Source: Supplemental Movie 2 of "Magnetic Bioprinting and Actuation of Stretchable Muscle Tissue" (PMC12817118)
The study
The authors load muscle precursor cells with iron oxide nanoparticles, gather them over magnetic patterns for 3 h into wrench-shaped tissues made only of cells (a central fiber with a two-armed clamp at each end), and study how the tissues can be held and mechanically stimulated in culture.

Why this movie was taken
It documents the loading step after bioprinting. The view is from above into one compartment of a soft silicone (Ecoflex) chip filled with medium. Two coated steel needles face each other, tips about 2 mm apart, magnetised by permanent magnets beside the chip. A freshly printed tissue is released from a pipette into the compartment. The cells are probably mouse C2C12 myoblasts, but the movie's caption does not say. It appears to be ordinary colour imaging through a stereo microscope, with no fluorescent marker. Scale bar 1 mm; frame interval and duration are not given.

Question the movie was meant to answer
How does the tissue behave once it is released near the two magnetised needles?

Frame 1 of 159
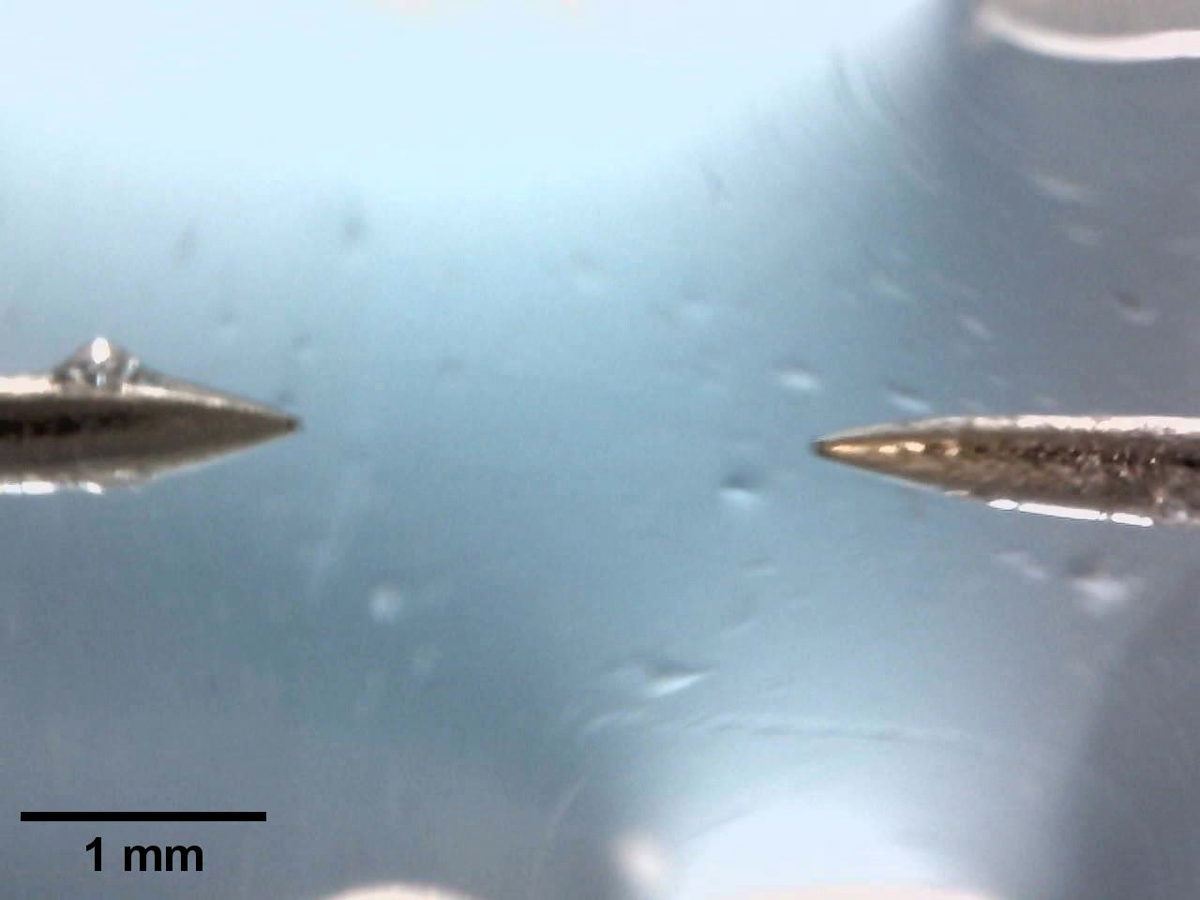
The system is a muscle precursor tissue made only of cells, probably C2C12 myoblasts, that have taken up iron oxide nanoparticles. In cells of this kind, such particles are generally endocytosed and held in endosomes and lysosomes, so each cell becomes weakly magnetic and is pulled toward wherever a field is strongest. After only 3 h of printing, the cells are probably held together mainly by young cadherin contacts and cortical actomyosin tension, with little matrix of their own. The tissue should therefore be soft and easily torn or bent. Its wrench shape gives it a central fiber and two clamps meant to seat on the needles, which would later act somewhat as tendons do, anchoring the ends so that tension can build and guide myoblast alignment and fusion.

The experiment asks whether magnetic pull on the cells' iron is enough to capture and orient this fragile tissue without breaking it. At this moment no tissue is visible in the compartment: the two magnetised tips face each other across about 2 mm of empty medium, and neither carries a recognisable cell mass. The small glassy bump on one needle is probably a trapped air bubble. This is the unloaded baseline.

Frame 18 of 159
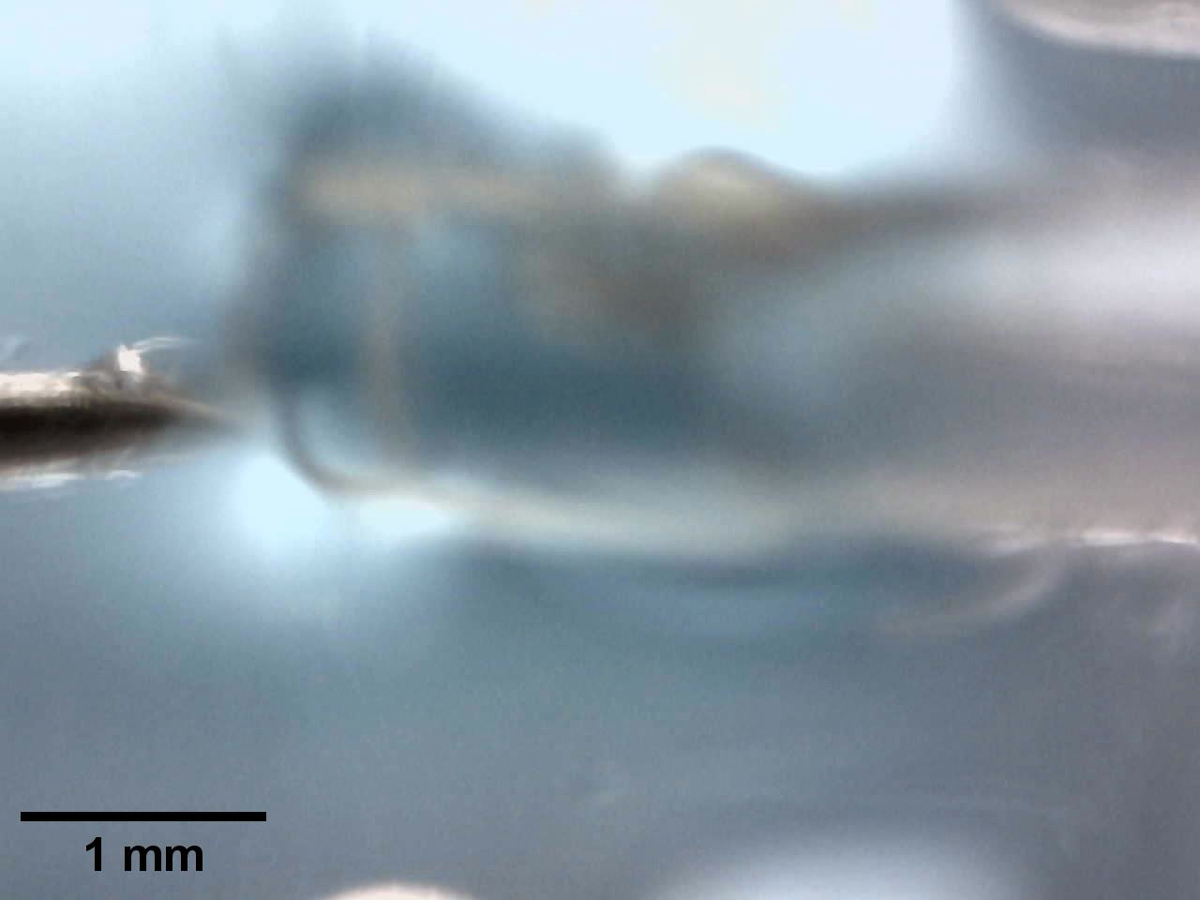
The tissue is still in transit, probably carried in medium inside the pipette that has now arrived over the gap. No free tissue can be seen and neither needle has visibly captured one, so the magnetic response has not begun to show. The pipette first hovers above the compartment, then appears to dip into the medium beside one needle tip. The blurred tan bands within it could be tissue, but they could equally be its walls, so I would not identify the cells yet. The needle's apparent shift is probably refraction through the disturbed liquid surface.

This step is a mechanical test of the young cell-cell contacts, since flow through the bore shears and may fold the tissue. Delivery close to the tips matters because the pull on the cells' iron depends on the field gradient, which falls steeply away from a sharp magnetised point. Farther out, flow and gravity would probably dominate.

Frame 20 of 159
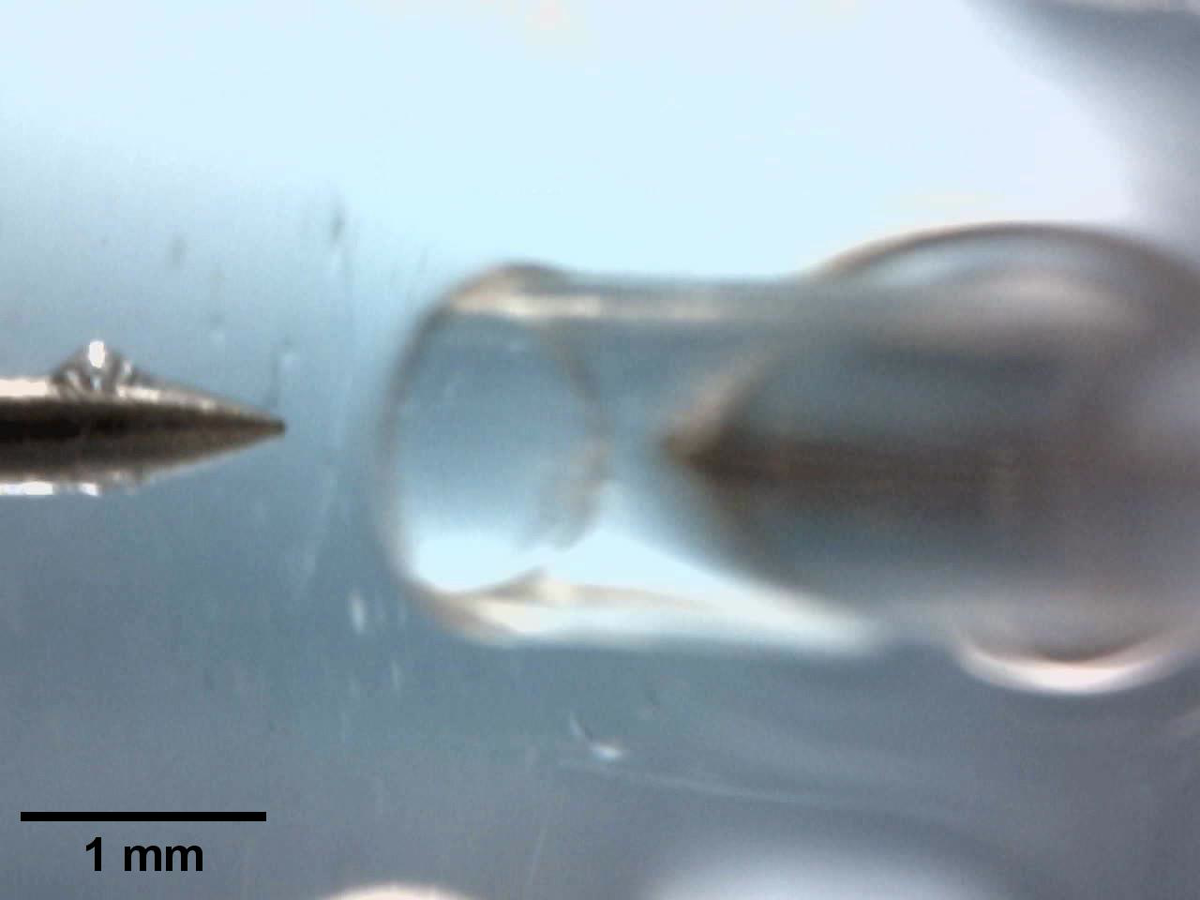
The tissue cannot yet be identified, and nothing at the pipette mouth shows it free to respond to the magnets. A small, irregular, pale texture a few tenths of a millimetre across appears against the inner rim, where the edge was only slightly thickened a frame earlier. It is nearly as light as the medium around it, whereas cells packed with iron oxide should absorb strongly and look dense and brown, so it is more probably liquid or refraction at the rim than tissue.

If the tissue is inside, it is probably farther up the bore, where outflow and settling would govern its movement and any magnetic pull on the cells' iron would be weak at this distance from a sharp tip. The visible needle tip remains bare, so capture has not begun there. The opposite needle lies behind the pipette, which means the darker tan band I considered as possible tissue earlier was probably that needle seen through the wall.

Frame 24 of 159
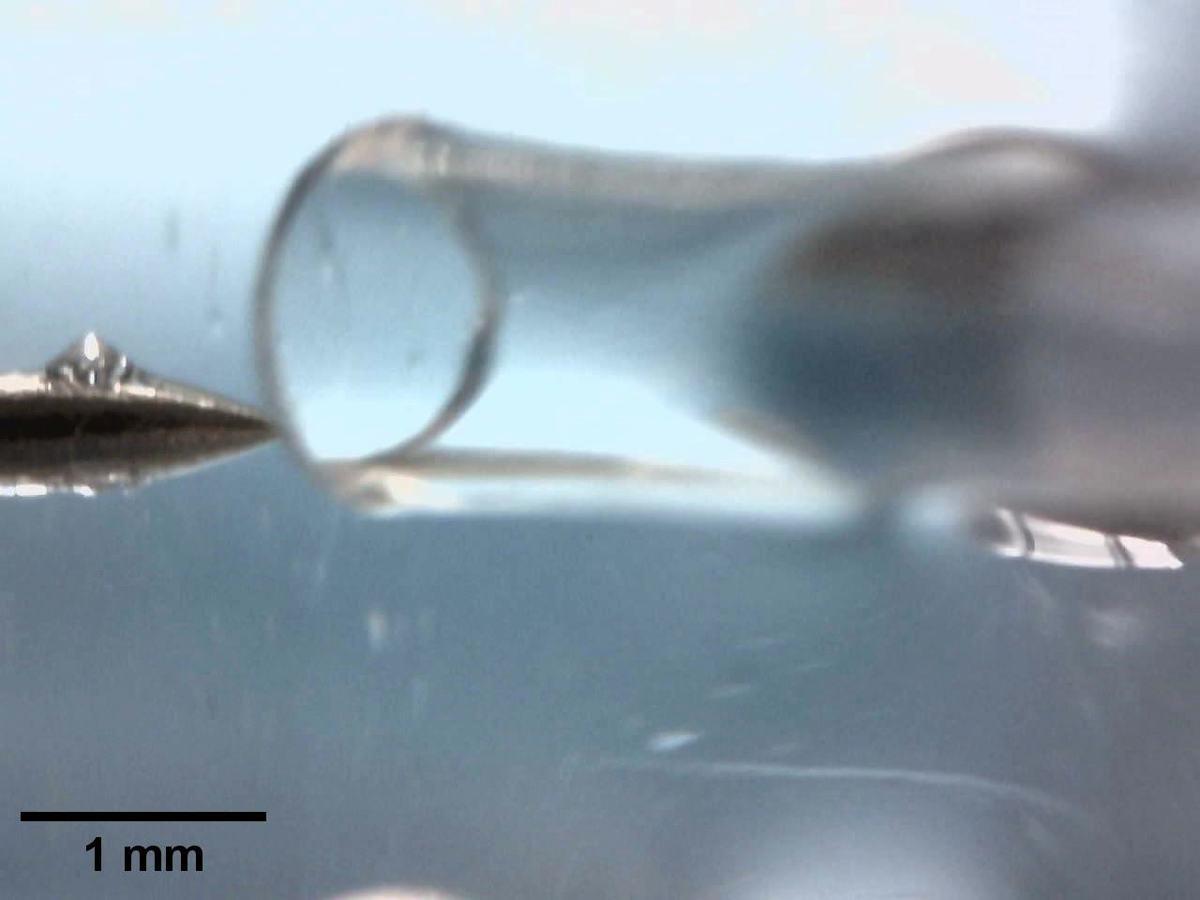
The tissue is still not visibly free, and nothing here shows its iron-loaded cells responding to the magnets. The operator has brought the pipette mouth across the gap until its rim overlaps the tip of the exposed needle, yet that tip carries no recognisable cell mass, and no fiber or clamp trails from the mouth.

The pale texture at the rim lasts only one frame, leaving a smooth, thickened edge, as expected of liquid or refraction rather than packed cells.

If the tissue is inside, flow and the pipette wall probably still set its position. Bringing the mouth this close should shorten the distance it must cross once expelled, so the steep gradient at the tip could capture cells before they settle.

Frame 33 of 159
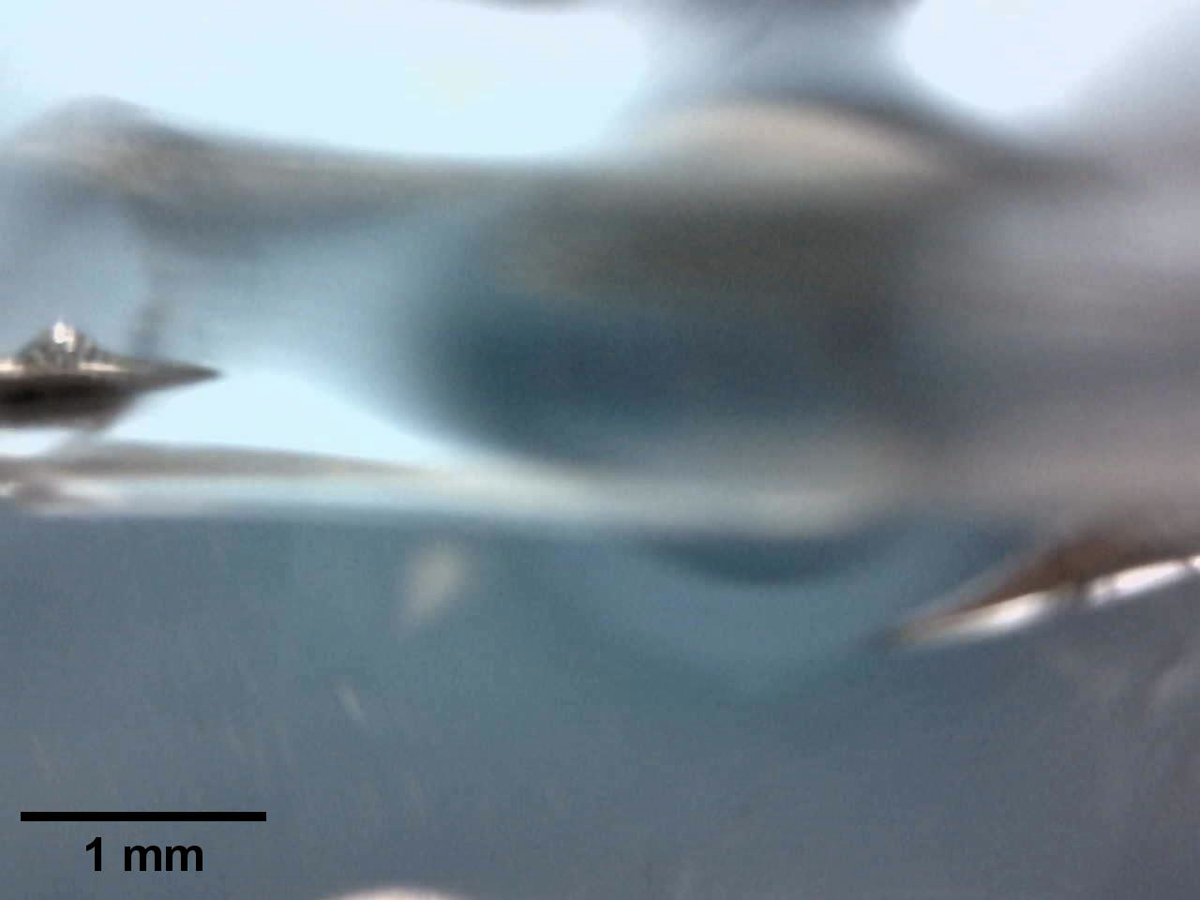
The tissue has still not been visibly released, so its iron-loaded cells give no sign yet of a magnetic response. The pipette mouth slides over one needle tip until the two overlap in view, yet that tip stays sharp and bare, and the opposite tip, first glimpsed through the wall, also carries no recognisable tissue.

The last millimetre or so of the bore stays clear while it is in focus. If the tissue is inside, it is probably farther up, perhaps behind the dark curved boundary that could be a liquid front. There, distance from the tip and any air gap would limit what the magnets can do, however well loaded the cells are.

The pipette then abruptly blurs and the needles appear displaced, probably by a deformed liquid surface. A faint pale patch between the needles could be tissue, but a pale mark already lay nearby, so reflection or refraction is at least as likely. The rim thickening persists, supporting its reading as wall.

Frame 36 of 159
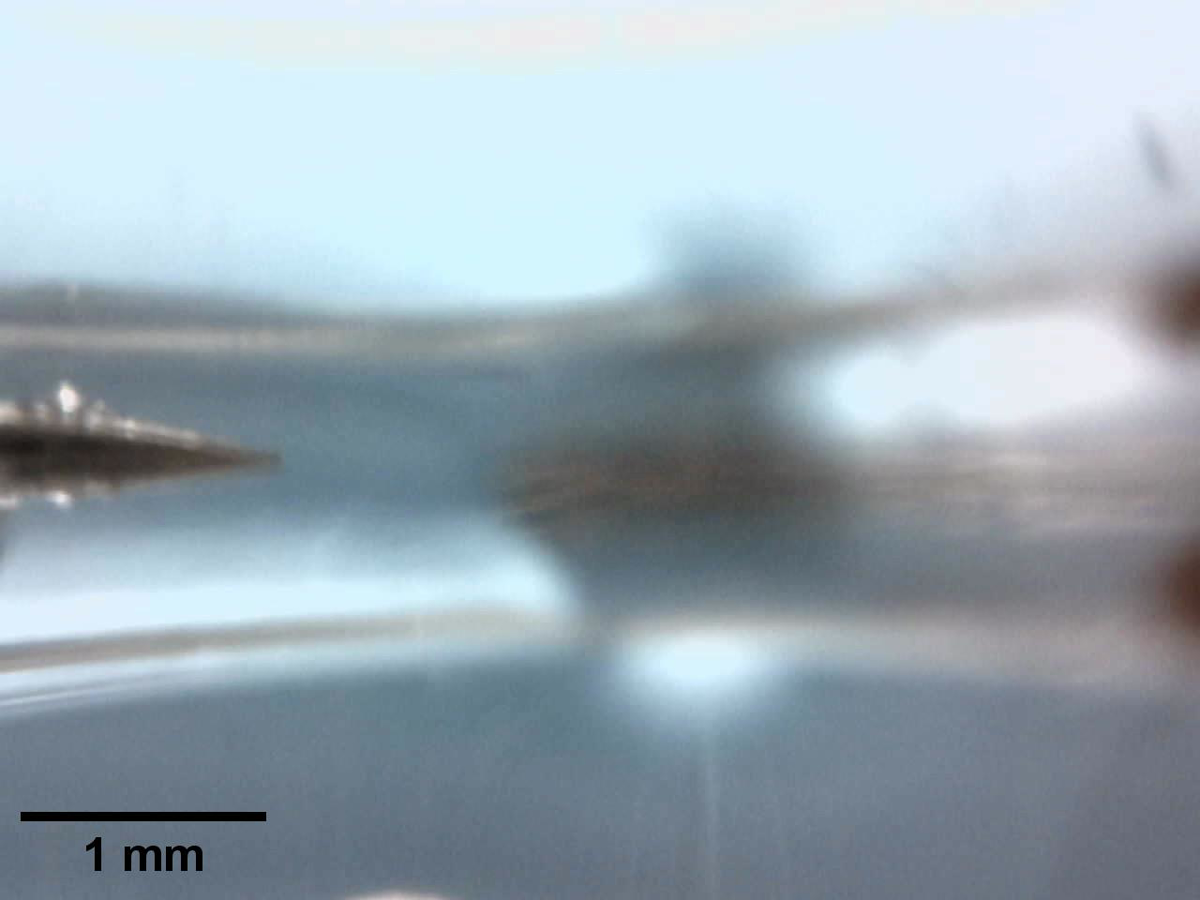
The tissue may now be glimpsed for the first time, still deep in the bore: two dense brown patches, one beside each wall, appear at the far end of the visible pipette. Their tone suits packed, iron-loaded cells and their pairing could be the two arms of a clamp, but blur and the edge of the view make this tentative. The exposed needle shows no capture, as its tip stays sharp and clean.

Over the last two frames the view reorganises abruptly, until the pipette's walls run along both sides of that needle. This is too sudden and widespread to be tissue moving under magnetic pull; the operator's hand and the disturbed liquid surface explain it better.

A greyer, streaky, tapering shape lies across the gap from the bare tip. The opposite needle vanishes from its earlier place beside the pipette at the same moment, so that needle, distorted through the wall and liquid, is the likelier source. The bore probably still restricts the cells, however strong the gradient nearby. The pale patch stayed put for two more frames before being lost, which argues against drifting tissue.

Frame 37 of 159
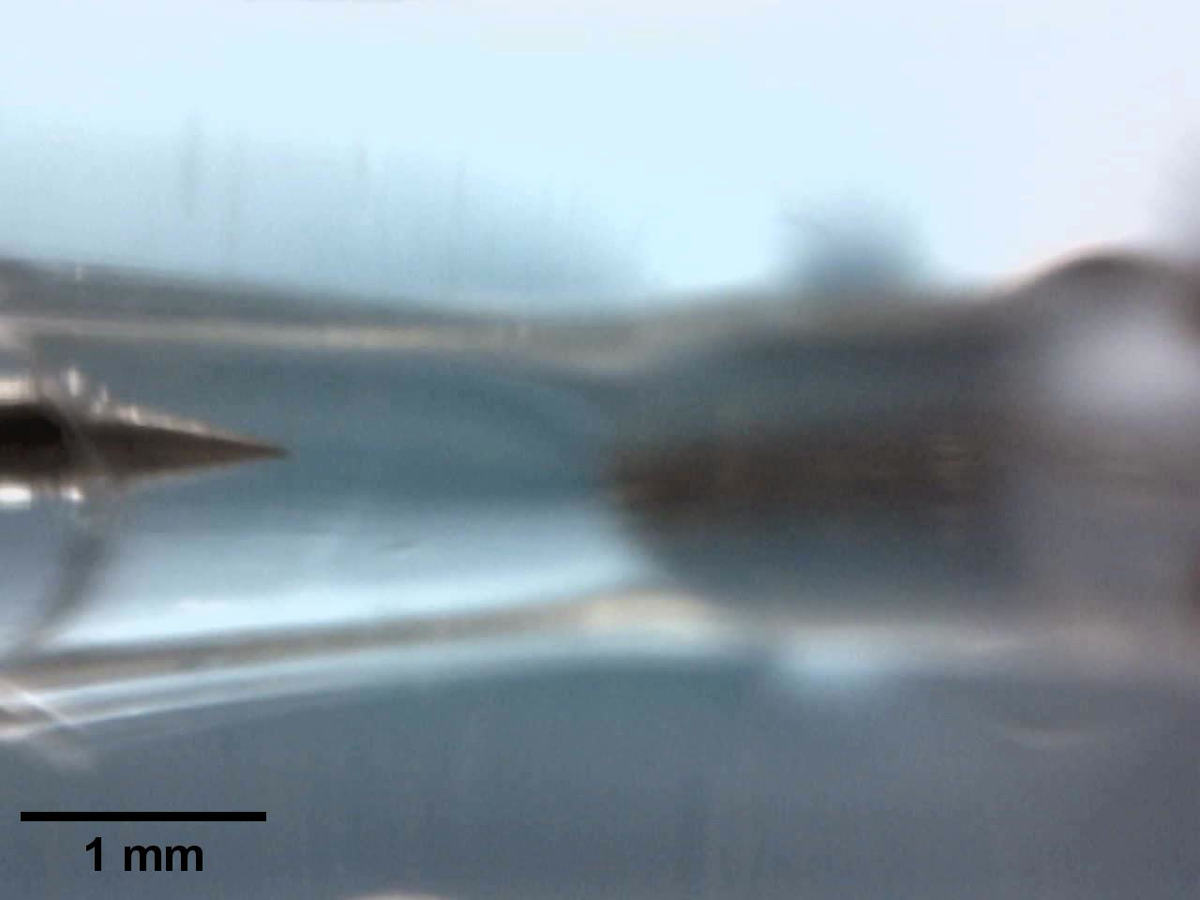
The system still shows no magnetic capture of iron-loaded cells: the exposed needle remains sharp and bare, and no fiber or clamp can be recognised outside the pipette. The two brown patches just glimpsed at the walls are lost in a single frame. Meanwhile the near end of the streaky shape retreats from the exposed tip by roughly 0.4 mm, and the curved dark boundary around it and the blurred marks on both walls shift the same way by a similar amount. That shared motion points to the pipette and liquid surface being moved, with the mouth's rim now crossing the exposed needle, rather than cells being pulled by the opposite magnet.

The streaky shape has become a darker, straighter band that ends at the curved boundary. This still suits the opposite needle seen through wall and liquid, with the moving boundary hiding or displacing its tip. If the patches were clamp arms, they were probably carried out of view with the pipette, so the bore and the liquid around the cells still set their position.

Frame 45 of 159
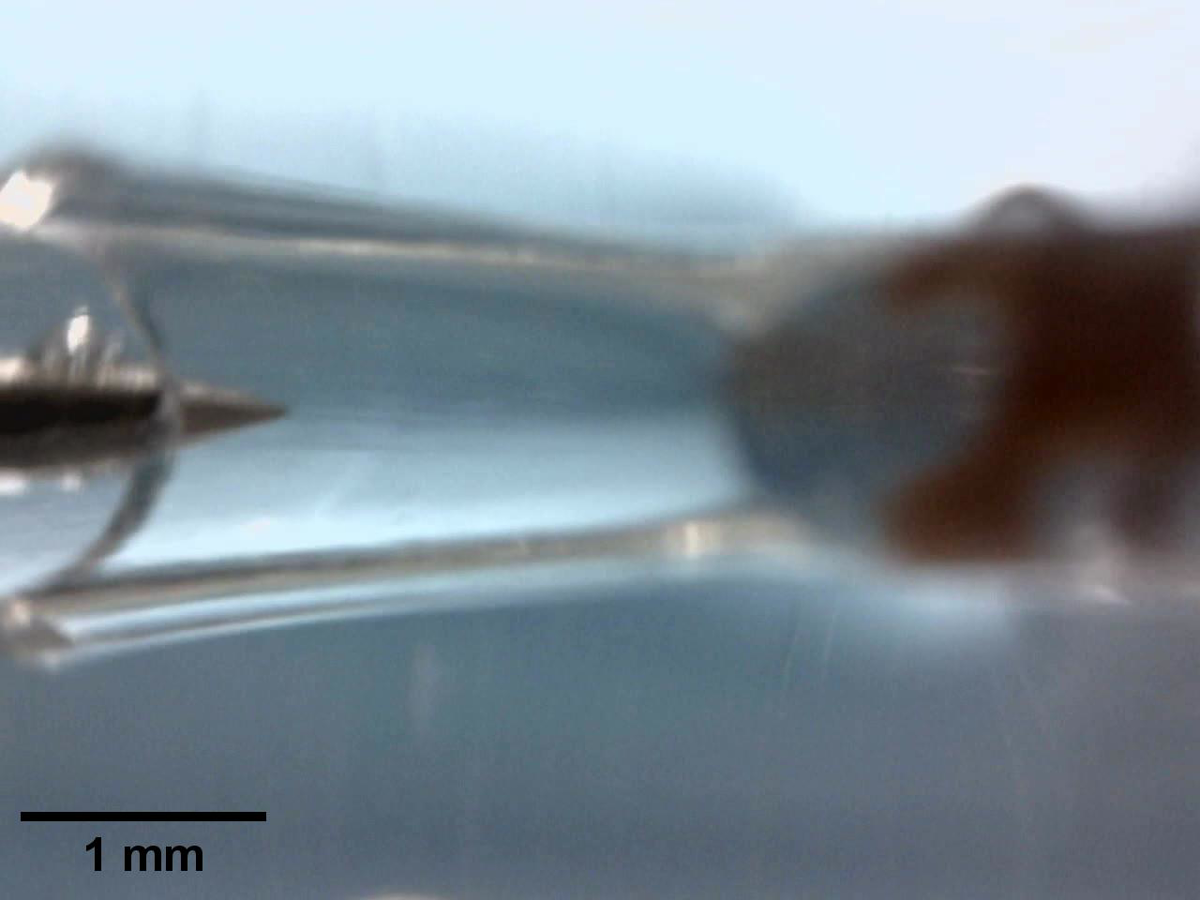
The tissue is now clearly identifiable for the first time: one two-armed clamp travels down the bore with its open end leading, toward the exposed needle. Its dense brown tone fits cells packed with light-absorbing iron oxide. The paired dark patches glimpsed at the walls return, barely advance at first, then speed up, gaining roughly 0.7 mm on a bubble that stays with the pipette. The cells are therefore moving through the bore, not just being carried with it. Those patches were thus probably the clamp's arms, while the fainter central band I debated earlier lies separately ahead and was not this clamp.

Both arms remain joined to a common base, so the young cell-cell contacts have kept this end together, although the curved wall may distort its width and the central fiber is not resolved.

Outflow or settling down a tilted bore probably drives the advance. The curved boundary ahead barely moves; if it is the liquid front, settling or magnetic pull becomes likelier than bulk flow. Capture has not begun, as the needle tip stays bare.

